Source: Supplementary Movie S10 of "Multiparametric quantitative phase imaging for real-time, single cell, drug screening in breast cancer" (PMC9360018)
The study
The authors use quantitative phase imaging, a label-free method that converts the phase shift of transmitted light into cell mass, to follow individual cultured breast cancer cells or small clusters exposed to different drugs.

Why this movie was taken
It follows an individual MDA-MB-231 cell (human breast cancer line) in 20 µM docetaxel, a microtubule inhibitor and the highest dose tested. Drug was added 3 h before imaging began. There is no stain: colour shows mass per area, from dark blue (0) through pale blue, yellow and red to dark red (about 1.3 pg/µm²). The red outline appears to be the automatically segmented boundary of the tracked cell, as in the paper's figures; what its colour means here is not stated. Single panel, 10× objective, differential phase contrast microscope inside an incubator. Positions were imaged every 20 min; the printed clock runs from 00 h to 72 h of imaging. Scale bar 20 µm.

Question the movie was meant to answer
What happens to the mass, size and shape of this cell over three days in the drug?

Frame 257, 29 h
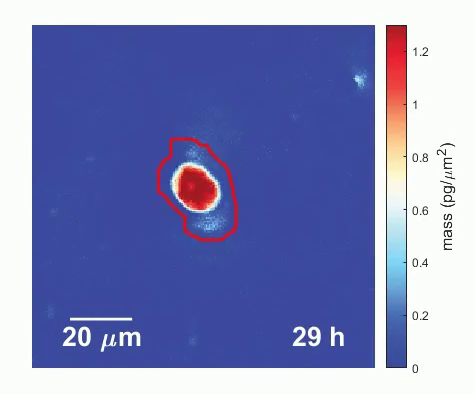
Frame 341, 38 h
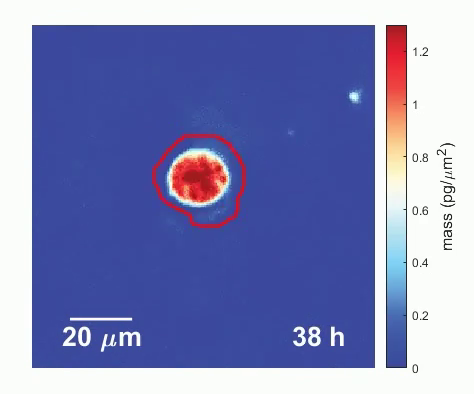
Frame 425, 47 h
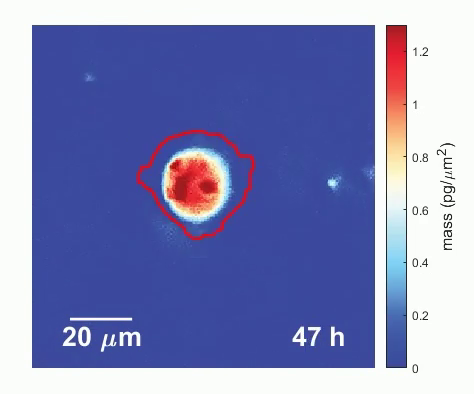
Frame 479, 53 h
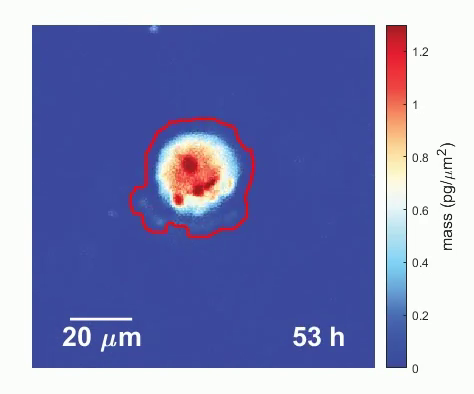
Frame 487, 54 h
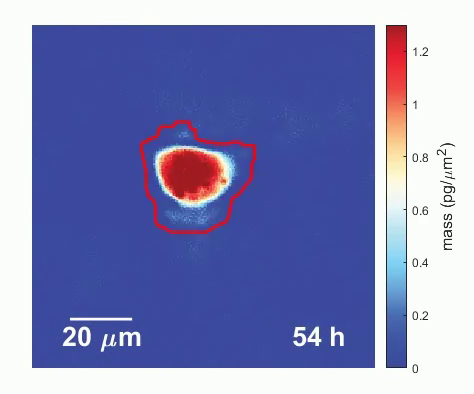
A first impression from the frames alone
Repeated fast contraction and respreading cycles for about 35 h, with increasing spread width. Seen: from about 22 to 57 h the interior alternates between saturated and mottled or pale states, often within 20-40 min, while the body goes from compact to broad (about 16 to 19-20 µm near 38 h, about 25 by 19 to 27-28 µm around 54-56 h). Area and density change in opposite directions, so mass is mostly redistributed. The cycles give way to a stably spread, crawling cell after about 57 h. Inference: this resembles a relaxation oscillator of actomyosin tension against adhesion. GEF-H1/RhoA activity is one candidate source of tension, and volume regulation is another. Whether the cycles are periodic, and whether they stop at a certain mass or adhesion level, is not addressed by the background.

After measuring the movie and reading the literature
Drugged cancer cell repeatedly tightens and loosens, irregularly
One breast cancer cell growing in docetaxel tightens and loosens from one 20-minute picture to the next, about ten times between 37 and 57 h, but with no demonstrable rhythm and by about as much as untreated cells of the same line.

Does a single MDA-MB-231 cell, growing in docetaxel, cycle between contracted and spread states for 35 h? First, what failed or could not be tested: periodicity came out against the claim, the vehicle comparison found no difference in size, and mass conservation cannot be tested because the movie clips density at 1.3 pg/um2.

Part is real. Between 37 and 57 h there are 10 peaks of saturated area. In 8 of the 9 largest one-step swings, area and density move oppositely, one only marginally; in the ninth, density falls at constant area. Over the window area and density are anticorrelated (r=-0.61), and low- and high-threshold areas diverge (r=-0.55), which a simple gain change would not give.

Imaging contributes. Debris away from the cell brightens and dims with the cell's area (rho about 0.6), and DMSO cells share a common fluctuation. The same debris does not follow the density swings (rho between -0.14 and 0.10), and the area-saturation link survives controlling for it (-0.91). But body edges widen when the cell is broad (r=0.55), as either flattening or blur would give. Sharp internal spots in broad frames favour flattening. Defocus specific to a tall cell is not excluded.

These are not demonstrable cycles. Successive residuals are almost uncorrelated, and only 1 of 6 uncorrected period tests falls below 0.05. Contractions faster than 40 min would be aliased. Onset at 22 h is not supported: area scatter is 10% from the start. Nor is a sharp end at 57 h: area steps halve, density steps fall only from 0.073 to 0.051.

Of 26 density-matched DMSO tracks in S1, about 12 have area steps, 14 density steps and 9 an anticorrelation at least as large as this cell's. Against an ordinary reading, only 2 of 26 match its saturation steps, most are more elongated, DMSO tracks are more correlated between images (median lag-1 0.39 over 73 tracks), and the S4 and S7 cells change slowly. So size is ordinary; form and timing may not be. One docetaxel cell cannot show a drug effect.

Mechanism is untested. Published GEF-H1 pulses follow microtubule depolymerisation, the opposite of docetaxel's action, though a fifth of taxol-arrested mitotic cells contract. The source paper's Fig. 4 plots mass and growth, not shape.

Conclusion: irregular tightening and flattening, probably real, ordinary in size for this line, and not shown to be an oscillator or a drug effect.

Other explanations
1. Imaging gain, focus or illumination. Certain for part of the area signal: peak brightness of debris away from the cell follows body area, rho 0.68 (53 images, 2-20 h), 0.60 (22 images, 26-37 h), 0.58 (38 images, 37-49.5 h); S1 field-mean area steps have variance 0.0032 vs 0.0013 expected from independent cells. Against it as the cause of the density swings: debris peak vs saturation rho -0.03, 0.10, -0.14; area-saturation partial correlation -0.91 controlling for debris at 37-49.5 h. Evidence in its favour that I cannot dismiss: body edge width rises with area (r=0.55, 37-57 h), as blur or flattening would give; debris half-width is weakly tied to area over 26-49.5 h (rho 0.26, p=0.04) and integrated debris too (0.33, p=0.01); one large density drop came at constant area. Interior texture rises with area (r=0.62) and spots stay sharp in broad frames, which speaks against blur, but clipping also lowers texture in compact frames. Debris could be probed only up to 49.5 h. Defocus specific to a taller cell remains possible. About 15-20% as main cause.

2. Regular actomyosin oscillator (GEF-H1/RhoA): about 5%. No reliable period (1 of 6 tests p<0.05, uncorrected); no reporter; docetaxel stabilises microtubules whereas published GEF-H1 release follows depolymerisation. Periods below 40 min would be aliased, so not excluded.

3. Volume regulation: about 5%; not testable from clipped dry mass.

4. Mitotic rounding and slippage: unlikely; states flip in 20 min, whereas taxol-arrested mitotic cells stay round for hours.

5. Segmentation artefact: the red outline jumps, but body thresholds show the effect independently of it.

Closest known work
Nearest opened: PMC2705188 (keyword passages). Nocodazole makes non-adhering and mitotic cells contract; in taxol, 80% of 57 mitotic cells (with spindle) do not contract and 20% (without spindle) do. Same: repeated contractions of rounded cells under microtubule drugs, including a taxane. Differs: NIH3T3, taxol cells mitotic, no multi-day growth. Left as new: at most the same kind of behaviour in one growing, docetaxel-treated MDA-MB-231 cell, not shown to be caused by the drug. Its reference list names Pletjushkina 2001 (cortical oscillations in spreading cells after microtubule depolymerisation) and Paluch 2005 (shape oscillations); neither opened.

PMC7710677 (opened by keyword): nocodazole-released GEF-H1 stimulates pulsed Rho/myosin activity in U2OS. Same: the proposed mechanism. Differs: local cortical pulses, 20 images/min, depolymerising drug.

Abstract only: PMC7399486 (BNIP-2/GEF-H1/RhoA in MDA-MB-231); PMC8833404 (single MDA-MB-231 cells show a wide range of stable morphologies).

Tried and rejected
- First debris probe picked up the red outline; redone with it masked.
- First downsampling of S10 picked up the outline, discarded; redone with masking.
- Periodograms against an AR(1) null: no robust period.
- Debris half-width as focus probe: no relation to saturation, weak relation to area over 26-49.5 h.
- Background mean: no relation to area or saturation.
- Mass conservation: not testable because of clipping.
- Searches for cortical oscillations after microtubule loss mostly returned unrelated papers; the final search was refused, quota used.

